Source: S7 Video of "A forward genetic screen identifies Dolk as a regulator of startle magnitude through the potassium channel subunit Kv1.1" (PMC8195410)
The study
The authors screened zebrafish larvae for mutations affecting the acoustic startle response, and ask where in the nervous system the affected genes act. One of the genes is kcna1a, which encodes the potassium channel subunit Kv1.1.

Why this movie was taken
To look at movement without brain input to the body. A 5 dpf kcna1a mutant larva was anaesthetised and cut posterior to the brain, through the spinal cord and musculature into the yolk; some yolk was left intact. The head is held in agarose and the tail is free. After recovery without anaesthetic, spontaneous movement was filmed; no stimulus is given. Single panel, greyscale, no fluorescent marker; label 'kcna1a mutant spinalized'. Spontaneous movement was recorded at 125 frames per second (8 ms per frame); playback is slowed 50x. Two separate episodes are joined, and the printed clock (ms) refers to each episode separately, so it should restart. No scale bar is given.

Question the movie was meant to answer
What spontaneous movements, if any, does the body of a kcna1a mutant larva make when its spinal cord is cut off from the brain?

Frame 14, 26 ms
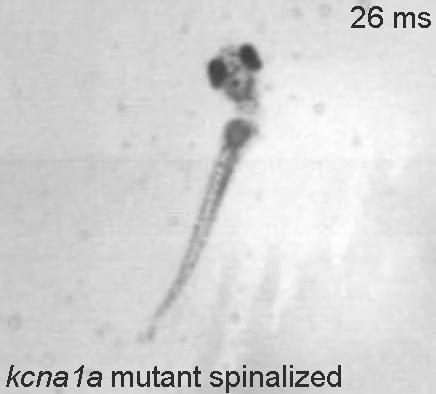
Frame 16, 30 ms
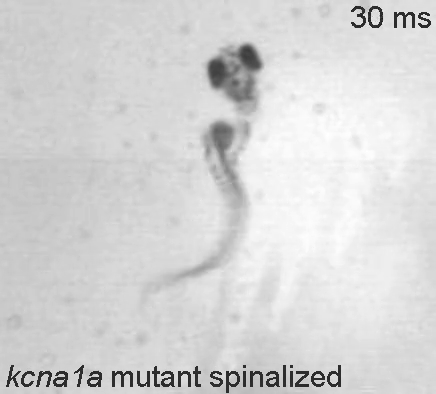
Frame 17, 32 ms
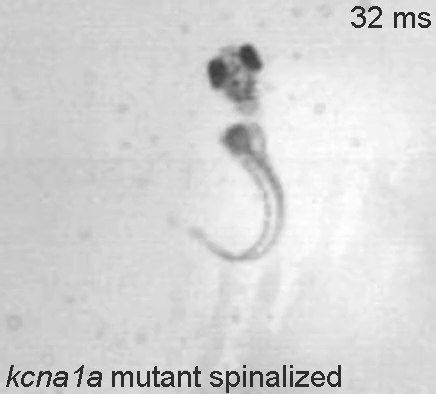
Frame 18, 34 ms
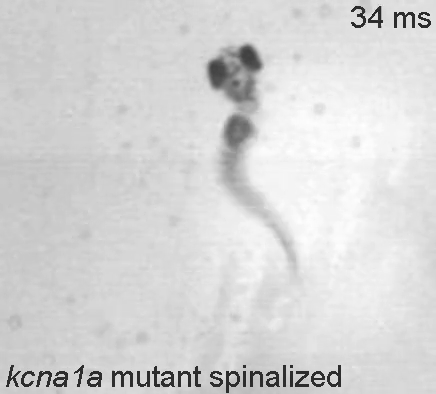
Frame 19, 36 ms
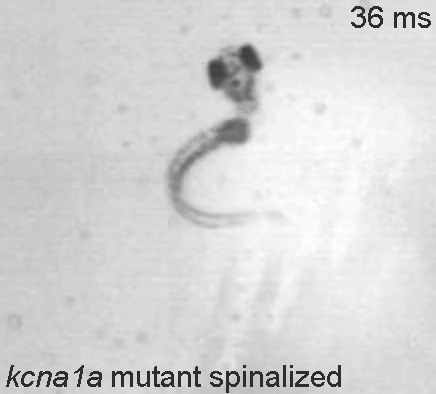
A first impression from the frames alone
The strong burst follows about the same number of weak beats and the same delay in both bouts. In the first episode the first clear weak bend is at 10 ms and the deep C at 30 ms; in the second they are at 20 and 40 ms. Each gap is 10 frames (about 80 ms at 8 ms per frame). Weak bends alternate first side, second side, first, second, then the third bend to the first side becomes the deep C. The notes describe an abrupt jump but not this matched count. I infer that rhythmic excitation may build to a threshold, for example through a slowly inactivating current or accumulating recurrent excitation unmasked by Kv1.1 loss. A random discharge of a cut Mauthner axon would not be expected to keep this delay. Two chosen bouts could match by chance.

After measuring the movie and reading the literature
Two violent tail bursts follow matching weak lead-ins
In both filmed bouts of one kcna1a mutant fish whose body was cut off from its brain, about four weak tail beats came before a violent bend, but two chosen bouts cannot show a fixed delay, and the only intact mutant bout available had a longer lead-in.

Whether the delay is fixed cannot be tested here: there are two author-chosen bouts from one larva, no recordings and no spinalized sibling movie. The one independent check, a spontaneous exaggerated bout of an intact kcna1a mutant (S6), came out against a fixed count: about six weak half-bends and 114 ms. That fish had its brain and opened with a turn, so it is an imperfect comparison.

Within the movie the observation is real, in 2 of 2 bouts. Midline tracking shows four alternating weak rear-tail bends and a developing fifth; then, within one frame, a trunk-wide C to the fifth bend's side. First weak peak to burst is 10 frames in both, and first zero crossing to burst about 10.9 frames, to within half a frame. Burst postures resemble each other, yet the footage is not repeated: rest posture and beat timing differ, and the bouts part company four frames into the burst. The Methods' 125 frames per second makes the delay 80-88 ms. The printed clock would imply 106 Hz beating, whereas 8 ms per frame gives 26 Hz, like the mutant scoot in S6.

The proposed build-up is not supported by what the tail shows. Bends grow in episode 1, but not steadily in episode 2. The posture just before burst 1 appears in bout 2 a full cycle early, without a burst, and the lead-ins fit each other better when shifted by that cycle than when aligned on the bursts. After the bursts the tail makes 8 and 10 more weak half-bends, some larger, with no second burst. A hidden slow variable with later refractoriness remains possible. In a toy model with a constant chance of switching, counts would match in roughly one pair in ten.

What stands is an abrupt jump from tail-only to whole-trunk bending inside an ongoing slow swim, on the same side in both bouts. Sudden recruitment of fast motor circuits is my inference. Sensory feedback is a rival (PMC5499942). A cut Mauthner axon is unlikely because exaggerated startle survives ablation and Mauthner physiology is normal, not because of the delay.

The paper already says mutants begin a scoot and then sometimes make rapid high-amplitude turns, and Fig 6F projects one spinalized bout. It gives no delay, count, side or phase, nor did ten searches. Coincidence within short bouts is the leading account; onset-to-burst delays from unselected spinalized bouts would settle it.

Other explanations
1. Slow build-up to threshold (inactivating current or recurrent excitation), giving a narrow delay: about 17%. For: equal delay; growing bends in episode 1; Kv1.1 in motor and V2a axons (Fig 7). Against: no steady growth in episode 2; f15-like posture at f64 without a burst; larger later beats without a burst (refractoriness could excuse this); longer lead-in in S6. A hidden variable unrelated to bend size is not excluded. Untested: no recordings.

2. Movement-evoked sensory feedback: about 11%. For: Rohon-Beard cells excite V2a neurons active in fast swimming (PMC5499942); could explain phase and side. Against: larger post-burst beats do not retrigger; the same posture failed at f64. Untested: needs paralysed fish.

3. Random discharge of the cut Mauthner axon: about 3%. Against: exaggerated startle persists after Mauthner ablation (Fig 5F,H) and Mauthner electrophysiology is unchanged (S2 Fig; n = 5-7). Neither tests a severed axon directly. The matched delay is not a reason to reject it.

4. Duplicate footage, splice or tracking artefact: about 1% or less.

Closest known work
Nearest: PMC8195410 (source; relevant passages and figures opened): same larva, states that thrashing follows scoot onset in intact mutants and that exaggerated bouts persist in spinalized ones. Left as new: the beat count, delay, side and phase in two bouts of one larva, and the one-frame tail-to-trunk jump.
PMC6744451 (passages opened): type II V2a neurons control amplitude through motor neurons; possible circuit basis, no Kv1.1 loss or delayed burst.
PMC5499942 (passages opened): mechanosensory input to V2a cells prolongs fast swimming; the transition studied is fast-to-slow after a stimulus.
PMC7995545 (passages opened): isolated zebrafish cord swims in episodes under NMDA or light; no mutant, no delayed burst.
PMC11407768, PMC6531463, PMC5494356 (search abstracts only): speed-specific spinal neurons; persistent sodium currents in tadpole swimming and struggling.
Ten searches found no report of a fixed number of weak beats before an exaggerated burst.

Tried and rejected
Duplicated or replayed footage: rejected. Amplitude or posture threshold: not supported, since f15 matches f64, where no burst followed, and larger post-burst beats do not trigger; 4-5 samples per cycle clip peaks, so amplitudes are approximate. Waveform alignment as support for the matched delay: came out against it, because episode 1's lead-in fits episode 2 better one cycle earlier. S6 automatic midlines are noisy around f166-171 and after about f223, so its count relies on viewed frames plus smoothed zero crossings.

